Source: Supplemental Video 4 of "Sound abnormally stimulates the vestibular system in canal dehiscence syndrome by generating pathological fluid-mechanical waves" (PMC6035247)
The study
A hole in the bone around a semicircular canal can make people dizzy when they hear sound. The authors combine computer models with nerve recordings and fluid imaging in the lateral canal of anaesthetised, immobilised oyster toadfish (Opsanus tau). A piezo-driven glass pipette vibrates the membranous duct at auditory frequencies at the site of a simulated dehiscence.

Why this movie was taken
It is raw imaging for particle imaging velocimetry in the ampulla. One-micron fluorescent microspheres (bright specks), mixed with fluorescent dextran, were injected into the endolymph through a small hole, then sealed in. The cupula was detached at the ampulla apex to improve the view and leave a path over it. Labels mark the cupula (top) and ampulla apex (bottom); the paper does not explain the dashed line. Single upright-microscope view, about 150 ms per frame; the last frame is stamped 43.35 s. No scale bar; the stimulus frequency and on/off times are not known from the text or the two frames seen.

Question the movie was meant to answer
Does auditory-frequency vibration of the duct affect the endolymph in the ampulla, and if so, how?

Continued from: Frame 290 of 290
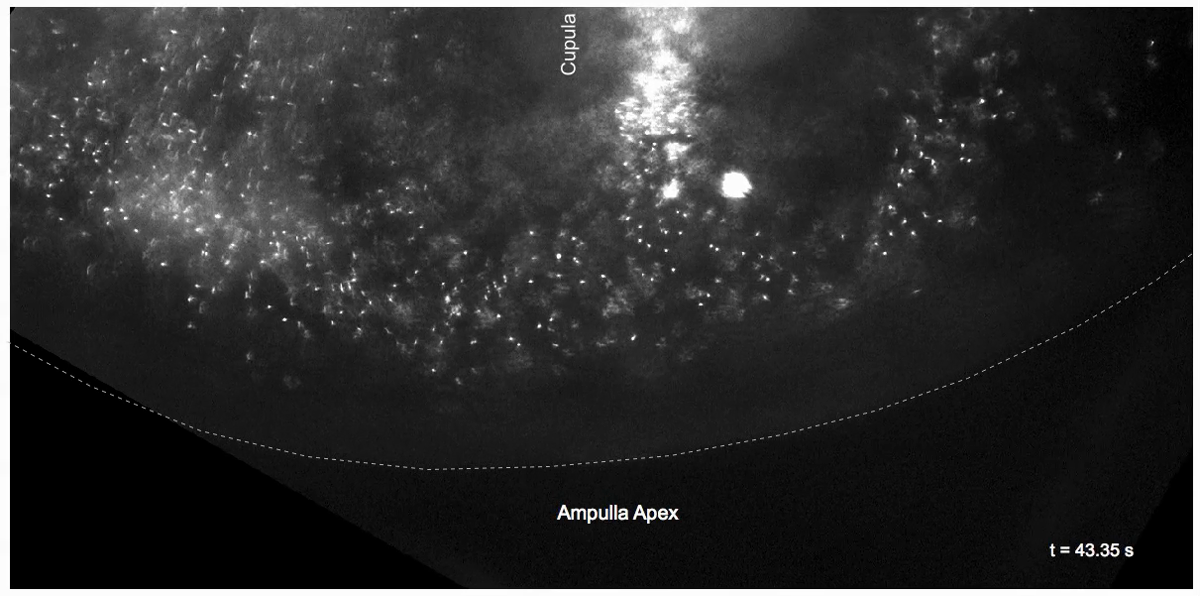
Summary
Endolymph normally bends the cupula, and so its hair bundles, when the head turns. Here the detached cupula leaves an apical bypass, and microspheres track fluid through it. Endolymph was still for the first second. Under 700 Hz it edged weakly toward the bead-rich side, then nearly stalled by 722 Hz. Within about half a second of the step to 733 Hz it began to stream toward the sparse side, and it weakened by about a third under 744 Hz. At 755 Hz the stream stopped within a second, then ran backward with growing speed until the step to 766 Hz, when it died away. At 777 Hz (24.45 s) forward flow resumed. It sped up again at 788 Hz and slightly more at 800 Hz, fastest in the open channel between cupula and wall and nil at the wall. After the probable switch-off near 34.05 s it halved within about a second, then faded over seconds to a weak creep still present at 43.35 s. The cupula followed: its bright core shifted slightly at 733–744 Hz, returned at 755 Hz, moved by about a third of its width by 34.35 s, and had undone rather more than half of that by the end. Vibration was probably rectified into slow pumping that deflects the cupula.

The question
Yes, very probably: auditory vibration of the duct drives a net endolymph flow whose strength and direction depend on frequency. Frames 1–9 give the still baseline, 76–119 the first current, 120–150 its loss and reversal under 755 Hz and the stop at 766 Hz, 164–228 the second onset and growth, and 229–290 the fade. Changes that follow the label within about a second, a motionless wall, and bead-rich pool, gap and far side moving together support real pumped flow. Against certainty, this is one preparation and one ascending sweep, stimulus times are inferred from the labels, and a late leak could add to the residual creep. Cycle-by-cycle oscillation was not resolved, and nerve responses are not shown.

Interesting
1. Flow is forward at 733–744 and 777–800 Hz but backward at 755 Hz, and nearly absent at 722 and 766 Hz. The back-flow grew while 755 Hz lasted and collapsed when it ended, whereas after switch-off the fluid did not reverse although the cupula recoiled much farther. Both favour reverse pumping over elastic recoil. Waves travelling both ways from the dehiscence may combine differently at each frequency; in other animals with a dehiscence, slow canal afferent responses also change sign with frequency (PMC10294846). Fairly sure of the reversal, less of the mechanism. Test: randomised frequencies with rests, varied pipette position and amplitude.

2. Flow has a fast and a slow part. It starts or stops within about a second of a frequency step, but after switch-off a remnant halves only about every three seconds while the cupula recoils over a similar time. The slow part may be fluid displaced around the recoiling cupula plus pressure stored in stretched walls. Sure of the two rates, less of the cause. Test: image wall displacement and pressure through on/off steps, with longer recordings to expose leaks.

3. The large bright cluster, the compact beads off the tip and the cupula's core move forward and back together, so they are probably parts of one elastic gel. The near-edge cluster was instead carried onto the tip and hardly returns, so it is probably a passenger of the fluid. Incomplete recovery of the gel could mean slow relaxation still under way, residual flow or gel creep. Moderate confidence, since depth may differ. Test: volumetric bead tracking in a labelled, intact cupula during afferent recording.

